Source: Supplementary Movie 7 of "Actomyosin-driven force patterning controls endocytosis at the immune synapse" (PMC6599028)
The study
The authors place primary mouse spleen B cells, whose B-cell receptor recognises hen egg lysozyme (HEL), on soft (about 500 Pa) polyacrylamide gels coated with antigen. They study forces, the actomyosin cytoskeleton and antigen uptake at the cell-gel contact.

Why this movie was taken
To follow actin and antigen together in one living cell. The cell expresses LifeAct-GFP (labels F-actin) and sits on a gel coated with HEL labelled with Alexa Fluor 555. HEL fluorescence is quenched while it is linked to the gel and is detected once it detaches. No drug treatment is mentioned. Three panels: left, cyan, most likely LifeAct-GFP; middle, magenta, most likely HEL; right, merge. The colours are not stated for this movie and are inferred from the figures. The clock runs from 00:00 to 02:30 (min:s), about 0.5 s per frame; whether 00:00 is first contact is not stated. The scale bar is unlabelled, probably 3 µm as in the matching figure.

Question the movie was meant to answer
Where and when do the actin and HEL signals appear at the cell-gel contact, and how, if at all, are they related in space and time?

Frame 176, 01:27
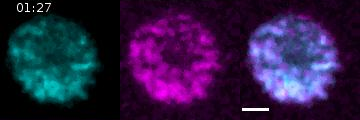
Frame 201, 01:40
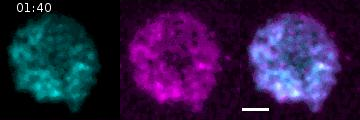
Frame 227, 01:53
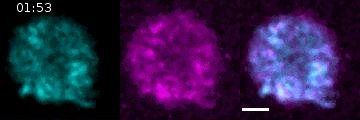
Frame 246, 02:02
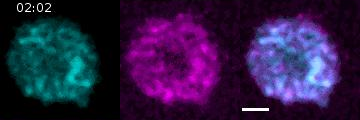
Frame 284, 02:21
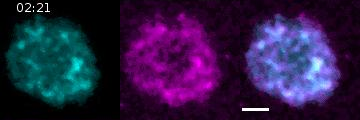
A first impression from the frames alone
One contact site stays actin-rich for about 70 s through five successive forms. Seen: the radial streak (01:21-01:34), compact focus (01:38-01:42), chain (01:46-01:55), bent band (01:59-02:04), rod (02:08-02:17) and final focus all lie at nearly the same place, while foci elsewhere typically last seconds. HEL is usually concentrated there too. The notes treat these as separate structures. Inference: the cell may keep a long-lived nucleation or adhesion site that outlasts its individual actin structures, perhaps held by strongly bound or clustered receptors. A fixed hot site would suggest that local history shapes where the cell pulls next.

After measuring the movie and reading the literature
A lasting actin spot under a B cell
In one B cell, one patch of its contact stays rich in actin, with matching antigen-channel signal, for at least 65-70 seconds while drifting about 1 µm inward and changing shape, but this is no longer than the cell's own slow actin dynamics would give by chance, and the source paper already plots patch lifetimes this long.

Against the claim first: three tests the idea of a special site would need came out negative, and others cannot be run. Surrogate movies that keep this cell's own spatial and temporal spectrum give actin runs as long as the observed one in 47-68% of 60 trials; early actin does not predict late actin better than surrogates (P=0.92); places do not regain actin after a gap more often than surrogates (P=0.60). Receptor clustering, traction and nucleation factors are not in the movie.

What is seen: in one cell, one region of the right flank stays enriched in LifeAct without a gap for 65-70 s, until the movie ends, and for most of the last 48 s it is the brightest actin in the cell. Brightness is steady, with no saturation or repeated frames.

Three details change. The patch is not fixed: it moves about 11 pixels (about 1.2 µm, assuming a 3 µm bar) inward, then stalls near half the cell radius. The five forms are a continuous change; the tracker makes two overlapping foci of it, but the dip between them is shallow or absent, so a relay and one shape-changing patch cannot be told apart. And lasting spots are not rare: 21 of 289 tracks exceed 40 s, and at a looser threshold another site lasts 76 s against 70 s here. The same place was also enriched at frames 42-54 and then lost actin before frame 172.

Foci living only 3-5 s cannot account for the run (at most 38.5 s in 24 simulations), but foci of 12-20 s can; a planted 70 s site was recovered in 5 of 5. So persistence is real but ordinary for this cell. Movie 5, the one other actin movie opened, has 11 of 683 tracks of at least 70 s.

The antigen channel follows actin closely (0.82, no lag), including in protrusions outside the cell body in 9 of 9 frames. Without a single-label control, bleed-through or close contact may contribute, so antigen holding the patch in place is untested.

The source paper is the nearest result: it plots patch durations to about 300 s, reports that antigen lengthens them, and proposes stabilisation by antigen binding. Germinal-centre B cells keep central actin foci up to 20 min; naive cells on membrane sheets mostly show foci under 5 s. What remains new is one patch's path and shape history, a new case of a known kind.

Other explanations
1. Local memory or a fixed nucleation/adhesion site (the first reader's inference). Tests run and negative: longest run P=0.47 and 0.68; early-late map correlation 0.54 against surrogate median 0.65, P=0.92; fraction of places re-enriched after a gap of at least 10 s 0.54 against 0.55, P=0.60 (60 surrogates). For it: (67,78) was also enriched at frames 42-54, fell to rank 0.2 near frames 101-120, and returned from 172, but such returns occur at about half of enriched places, as in surrogates. About 0.05.
2. Overlap of independent foci. Foci living 3 or 5 s give at most 27 and 38.5 s (12 runs each), so they cannot explain it; 12 s gives median 54, maximum 73 s; 20 s gives median 61.5, maximum 98 s. So somewhat longer-lived foci can. Positive control: planted 70 s site gave 70-87 s in 5 of 5. About 0.1.
3. Fold, close contact or bleed-through. Actin-magenta correlation 0.82, zero-lag symmetric. Protrusions outside the body also carry magenta: 57-111 above background against 88-96 in the body, in 9 of 9 frames tested, as expected from bleed-through or from antigen held on membrane; but magenta per actin varies between protrusions and some shapes differ, so pure bleed-through is unlikely. There is no single-label control. This weakens the antigen link, not the actin persistence. About 0.05 as full explanation.

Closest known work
PMC6599028 (source, opened): nearest; same system, patch durations beyond 70 s already plotted. Left as new: only the path and shape changes of one such patch. PMC8236648 (opened, passages): germinal-centre B cells, stable central F-actin foci up to 20 min, WASp-dependent; differs in cell type and lipid bilayer. PMC6917489 (opened, passages): naive B cells on membrane sheets, most foci under 5 s, transient antigen colocalisation; differs in lifetime and substrate. PMC4355629 and PMC5765046: search abstracts only.

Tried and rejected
Special or remembered site: rejected by four surrogate tests. My first draft said no actin vanished and returned at this place; that was wrong (frames 42-54, then 172 on) and is corrected, with a recurrence test. It also said 10 s foci suffice; only 12 and 20 s were repeated. Raw brightness occupancy was rejected as the main test because the lower cell is bright throughout. No actin-HEL lag found; the site's own lag curve is uninformative because both share a slow rise. Gel and cell frames could not be separated: the cell barely moves and no beads are shown. Movie 5's 690 s link is an upper estimate at 5 s sampling.

